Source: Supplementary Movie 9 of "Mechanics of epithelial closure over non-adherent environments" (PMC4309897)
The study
The authors seed sheets of human keratinocytes (HaCaT) on micropatterned substrates that contain regions cells cannot adhere to, film how the sheet behaves around these regions, and test the roles of gap geometry, cell-cell junction proteins, proliferation and contractility.

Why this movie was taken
It is the control for the junction-protein knockdowns (α-catenin, desmoplakin). The HaCaT cells here carry a non-targeting shRNA introduced by retrovirus. Single panel, phase contrast with a red overlay; red marks the microcontact-printed fibronectin (adhesive area), and its brightness is uneven over the field. The dark circle near the centre is the non-adhesive gap, 100 µm in diameter, blocked with Pluronics. Cells were seeded at high density, left to adhere for 1-2 h, and floating cells washed off before imaging. The printed clock (hh:mm) runs from 00:00 to 14:36 over 74 frames, which works out at about 12 min per frame. Scale bar 50 µm.

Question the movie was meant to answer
How do keratinocytes with a control shRNA behave around and over a circular non-adhesive region over time?

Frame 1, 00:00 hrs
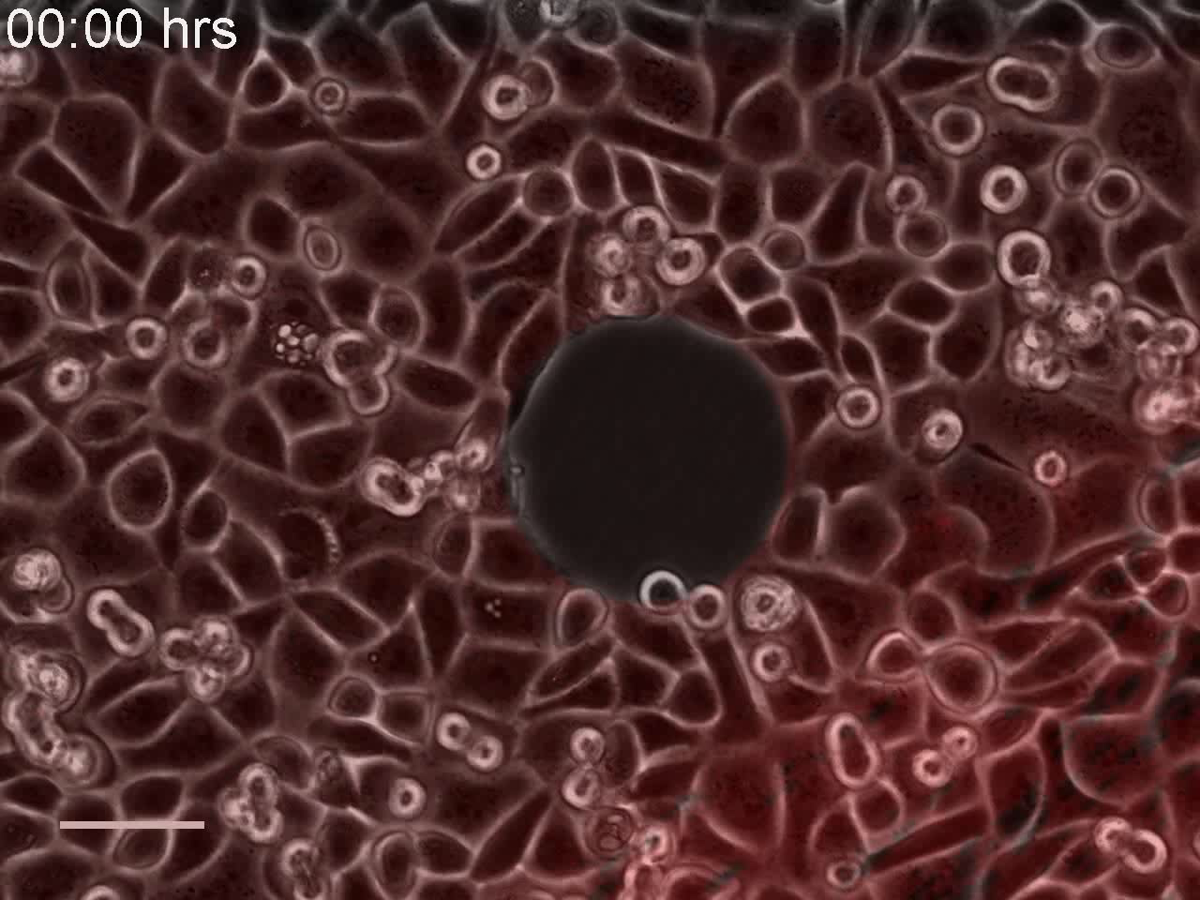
HaCaT keratinocytes have formed a nearly confluent sheet on printed fibronectin, which their integrins bind, while the Pluronics-blocked circle denies them a foothold. In epithelia generally, α-catenin couples cadherin junctions to actin and desmoplakin couples desmosomes to keratin, so the cells pull on one another as a mechanical unit. Crawling needs adhesive substrate beneath a lamellipodium. To cover this gap, cells would therefore have to be held up by their neighbours, perhaps drawn inward by a contractile actomyosin cable along the free edge, as in other epithelia. The non-targeting shRNA should leave the junctions intact, giving the baseline for the knockdowns.

At this moment the sheet is open only over the circle, whose margin the cells follow closely, and at small slits such as one between broad, flat cells beside the gap. Polygonal cells share continuous phase-bright borders, consistent with established contacts, though phase contrast cannot show the junction proteins or a cable. The border cells have no broad protrusions over the gap; only a narrow lip on one flank seems to reach past the fibronectin. Rounded, refractile cells sit on the layer, one partly over the gap's rim; most are probably unspread cells left from dense seeding, with some dividing or dying. One cell near the gap holds a cluster of vacuoles, possibly a sign of stress.

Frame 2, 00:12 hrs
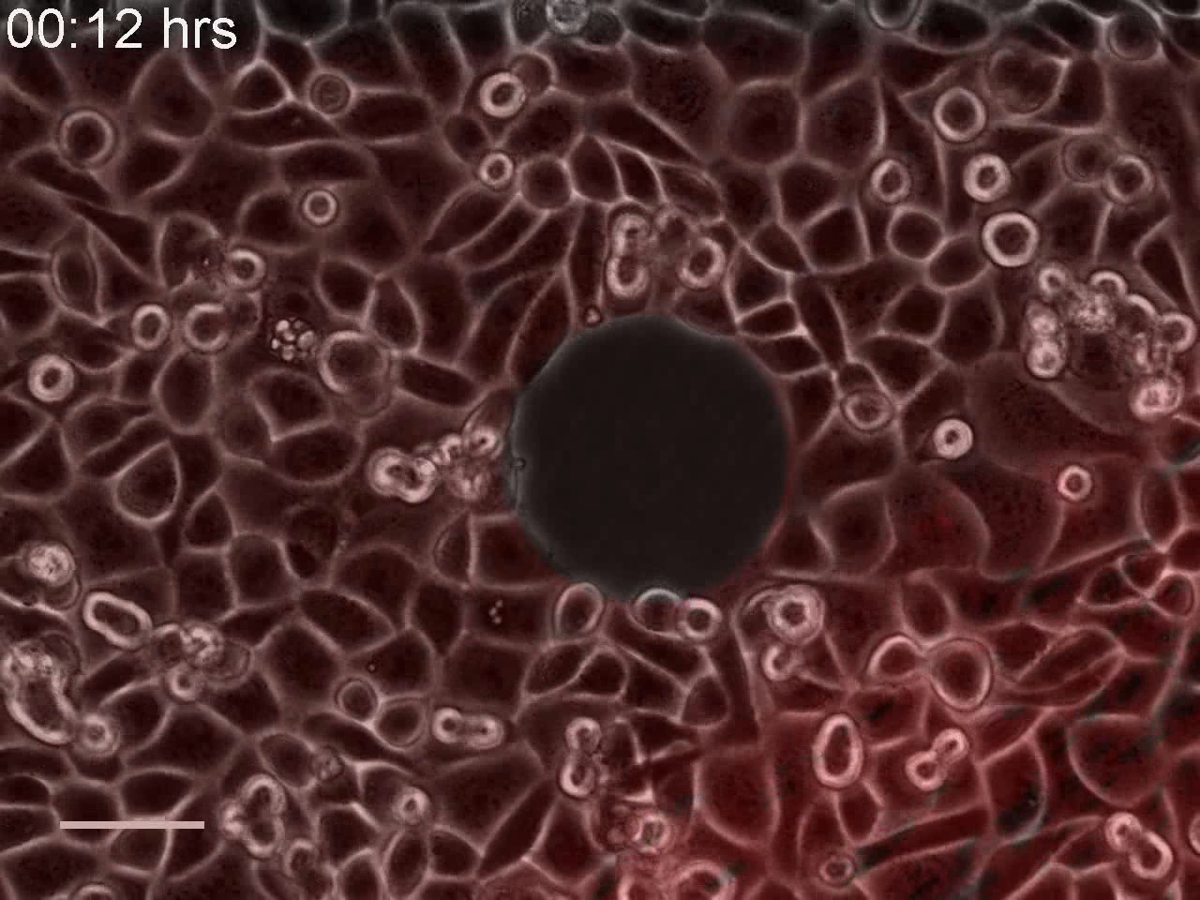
The sheet is active on fibronectin but has not visibly advanced over the Pluronics circle, whose uncovered area is nearly unchanged. By contrast, the small slit between broad, flat cells beside the gap has closed. Those cells probably sealed it by extending lamellipodia over the fibronectin, with Rac-driven actin assembly and new integrin adhesions, though stretching of neighbours could contribute. Near the circle, cells also shift their shared borders while the layer stays continuous, which suggests the junctions can remodel without breaking.

Some rounded cells are losing their bright halos, including one beside the gap and one at its rim, as expected if they flatten or settle into the layer. A polygonal cell far from the gap may have rounded up for mitosis, but a loose cell drifting over it would look similar. Twelve minutes is too short to tell whether the sheet will bridge the circle.

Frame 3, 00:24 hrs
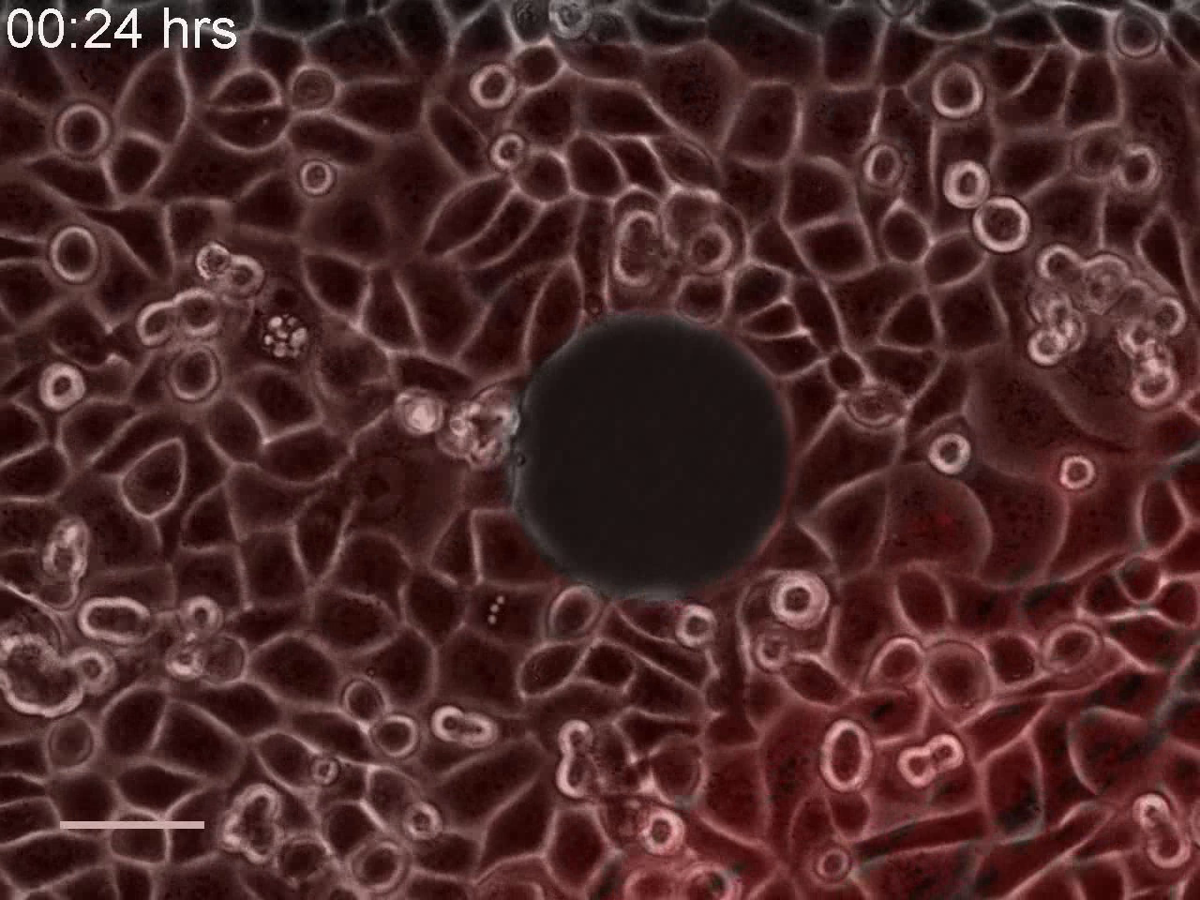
The keratinocytes keep settling onto fibronectin and knitting together, while the Pluronics circle stays uncovered with almost the same outline. A rounded cell at the gap's near-circular border has lost most of its halo, leaving a thin lip there, and a large rounded cell near the vacuolated one has flattened out of view. Above the gap, a refractile cluster has become broader and dimmer. Probably these late arrivals are finding integrin contacts and making junctions with their neighbours, which adds cells to the layer, although some may simply have moved off.

Other loose cells beside the gap have shifted and regrouped, so they are only weakly held. A very thin, widely spread cell is now plain there, and its neighbours' borders have sharpened and straightened, consistent with junctional tension though not a measure of it. The rim cells show no coordinated inward movement, so neither cable contraction nor crowding has yet visibly moved the edge inward.

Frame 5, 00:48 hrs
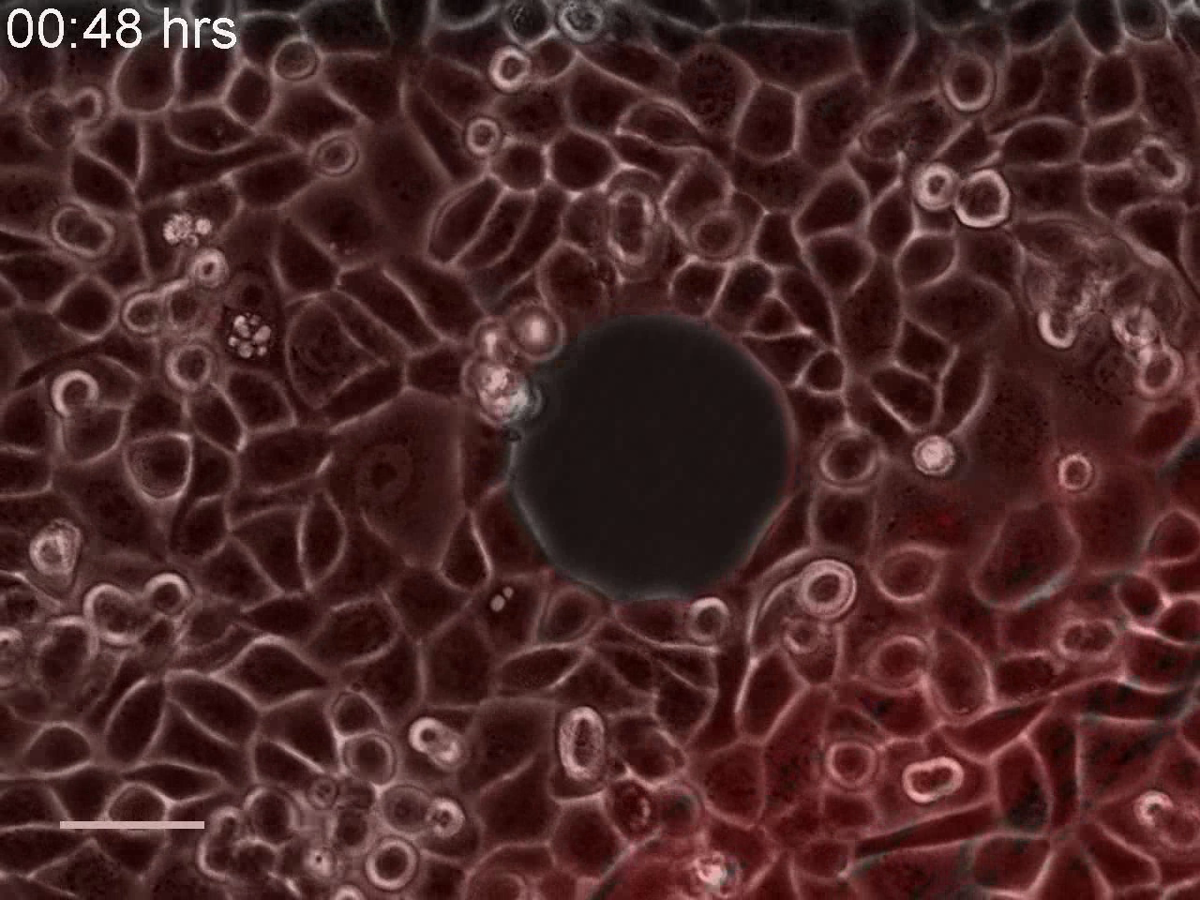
The sheet is still integrating cells and remodelling its contacts, but it gains no obvious area over the Pluronics. The gap's outline has become slightly more polygonal, with straighter stretches along its lower flanks. That would fit tension along the free edges of individual border cells, perhaps from actomyosin, though local lip growth over the rim could look similar and no cable can be seen.

Beside the vacuolated cell, a large flattened cell has gained a crisp outline against its neighbours, supporting the idea that late arrivals join the layer. Farther from the gap, a refractile clump spreads into a broad, thinner patch, probably as its cells gain integrin contacts. The wide, thin cells nearby have redrawn their borders.

A loose rounded cell near the vacuolated one turns granular and puts out small bright bodies that stay close beside it, suggesting blebbing, perhaps early in apoptosis. Another refractile cluster shifts along the gap's rim without spreading across, consistent with weak attachment. The vacuolated cell persists, so its vacuoles have not proved immediately lethal.

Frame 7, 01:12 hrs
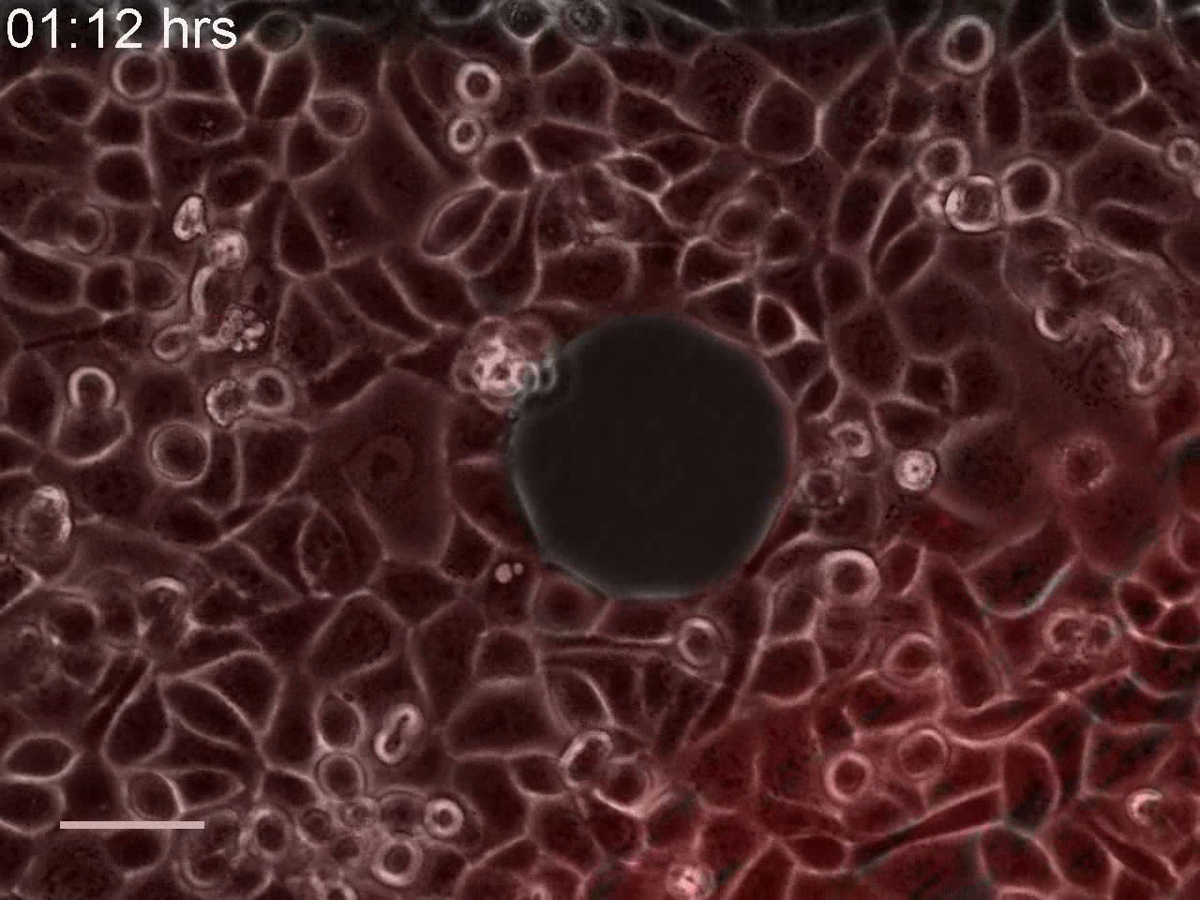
The keratinocytes keep packing into the fibronectin-bound layer, but the sheet gains no measurable area over the Pluronics. The gap's straight facets have lasted about 24 minutes, longer than a single-frame fluctuation; tension along individual cells' free edges remains a plausible but unproven cause. Recruitment continues: an elongated rounded cell above the gap loses its halo and flattens, and the sharply outlined newcomer beside the vacuolated cell now has polygonal borders, consistent with its being incorporated among its neighbours.

Left of the gap, a triangular cell becomes progressively circular while staying in place, probably mitotic rounding as cortical actomyosin tension and internal pressure rise, though division has not yet been seen. Right of the gap, two smaller rounded bodies replace one, from either division or fragmentation.

The blebbing cell near the vacuolated one has drawn into one compact, refractile mass, so its blebs probably never separated. It may still be dying.

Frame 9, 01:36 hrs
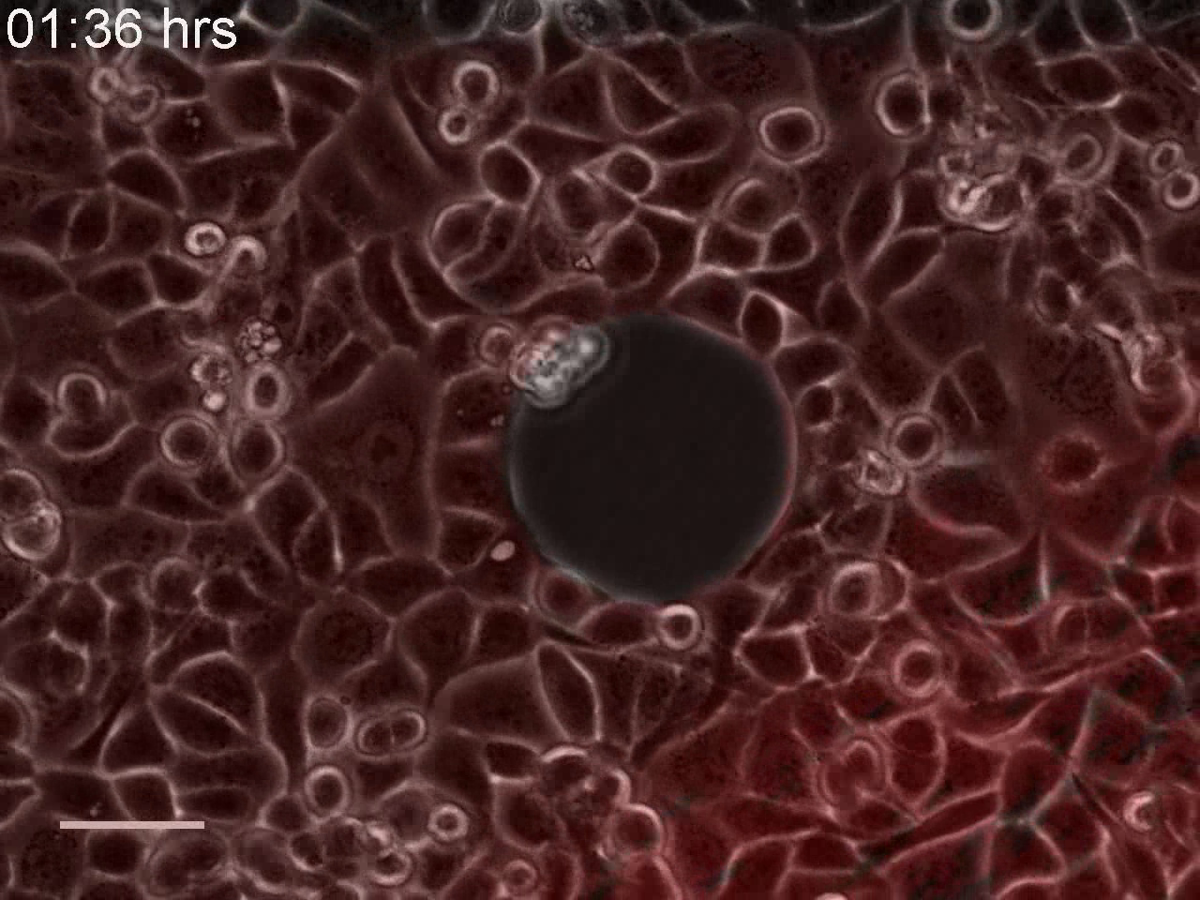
The sheet still fails to advance over the Pluronics, and its free edge has relaxed: the straight facets have softened into a nearly circular margin without measurable area gain. Edge tension in the border cells is evidently not building steadily.

The refractile cluster at the gap's rim first drew back onto the sheet, then swung out over the gap, leaving one rounded cell behind. That reversal suggests passive tethering to rim cells rather than crawling or bridging.

Within the layer, a polygonal cell above the gap has become round and bright-edged, probably entering mitosis by cortical actomyosin contraction and swelling. The rounded cell left of the gap has not divided, and its neighbour has now rounded too. Below, an elongated refractile body now shows two lobes separated by a boundary, either late cytokinesis or a loosely attached pair. The vacuolated cell persists.

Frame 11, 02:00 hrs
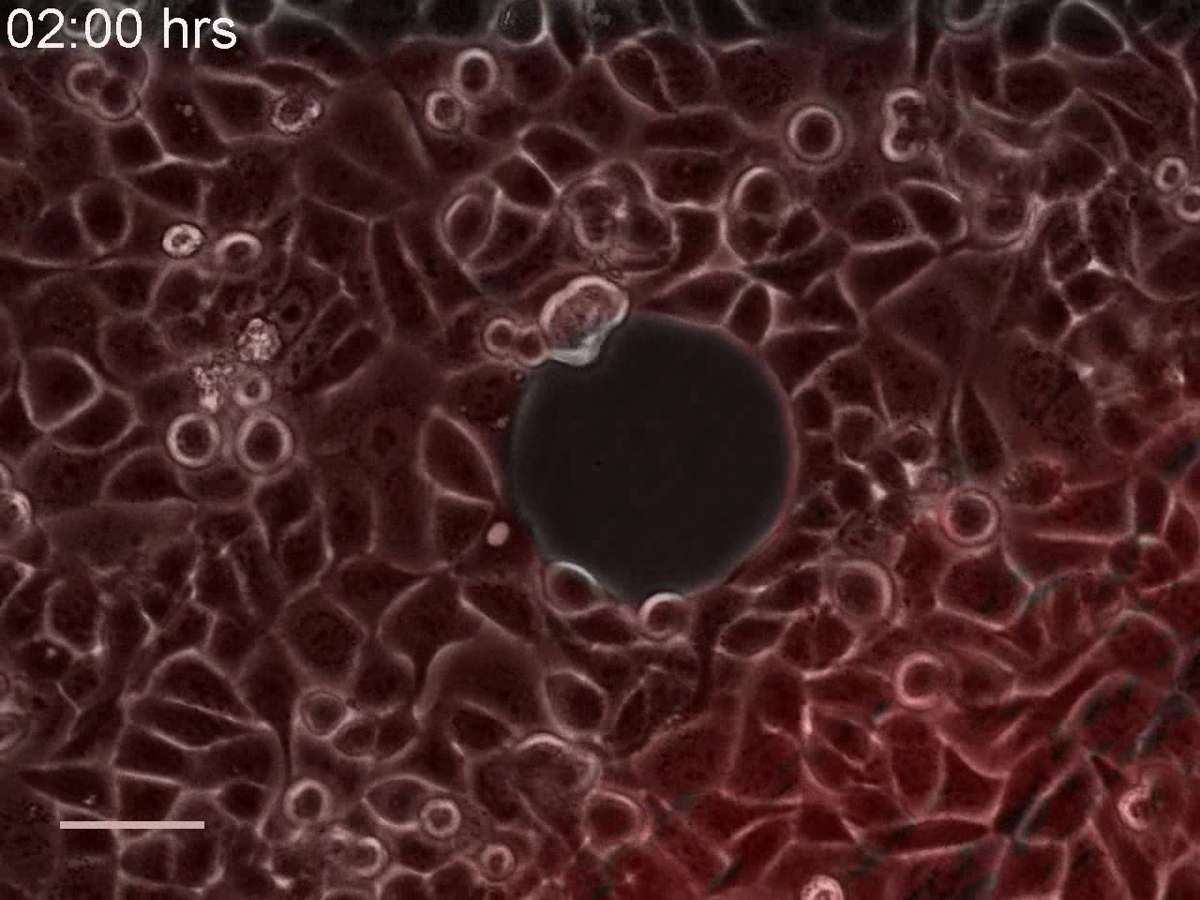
The sheet is recruiting and dividing on fibronectin while its free edge makes no measurable advance over the Pluronics. The cluster overhanging the rim has been drawn back, rounding into a compact mass now mostly on the layer. Because this return was steady, my passive-tethering reading may be incomplete: rim cells may be pulling it in, or its own cells may be gaining adhesions. Two rounded cells on the lower rim bulge slightly over the gap, but a bulging cell is not a moving sheet.

Above and right of the gap, a round cell has pinched into a dumbbell within 12 minutes, probably as an actomyosin ring drives cytokinesis. The earlier two-lobed body has given way to small, flatter adjoining cells, which favours division. Right of the gap, a new round cell appears within 12 minutes, perhaps by mitotic rounding. The pair of round cells left of the gap remains undivided. Farther to the right, a refractile clump flattens into the layer, so late arrivals are still probably joining, adding to crowding.

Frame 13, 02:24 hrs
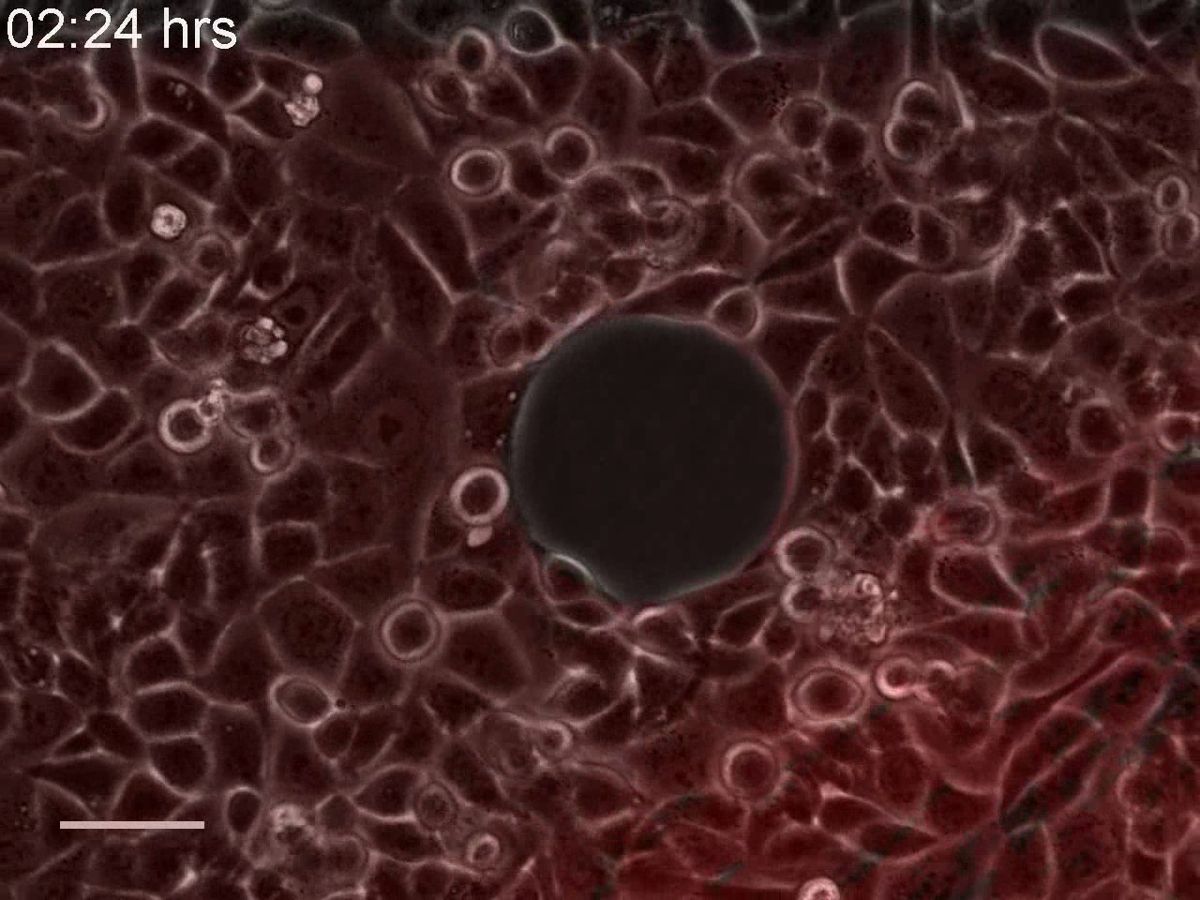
The sheet is absorbing cells and dividing on fibronectin, but this growth has not pushed its edge measurably over the Pluronics. The overhanging cluster flattened against the layer within 12 minutes and has lost its refractile mass, leaving a smooth margin. My passive-tethering reading now looks inadequate: the cluster's cells probably gained adhesions to the substrate or to rim cells. One lower-rim bulge has flattened too, while the other persists as a small lip.

Several divisions support mitosis as a source of crowding. The right-hand member of the round pair left of the gap has become two smaller cells, and a round cell above and right of the gap has given two flattening daughters. A spindle-shaped cell beside the gap rounded up within 12 minutes, probably entering mitosis by cortical actomyosin contraction.

Near the lower right rim, a rounded cell has broken into a blebbed cluster, probably apoptosis, so loss partly offsets the gains. The vacuolated cell persists.

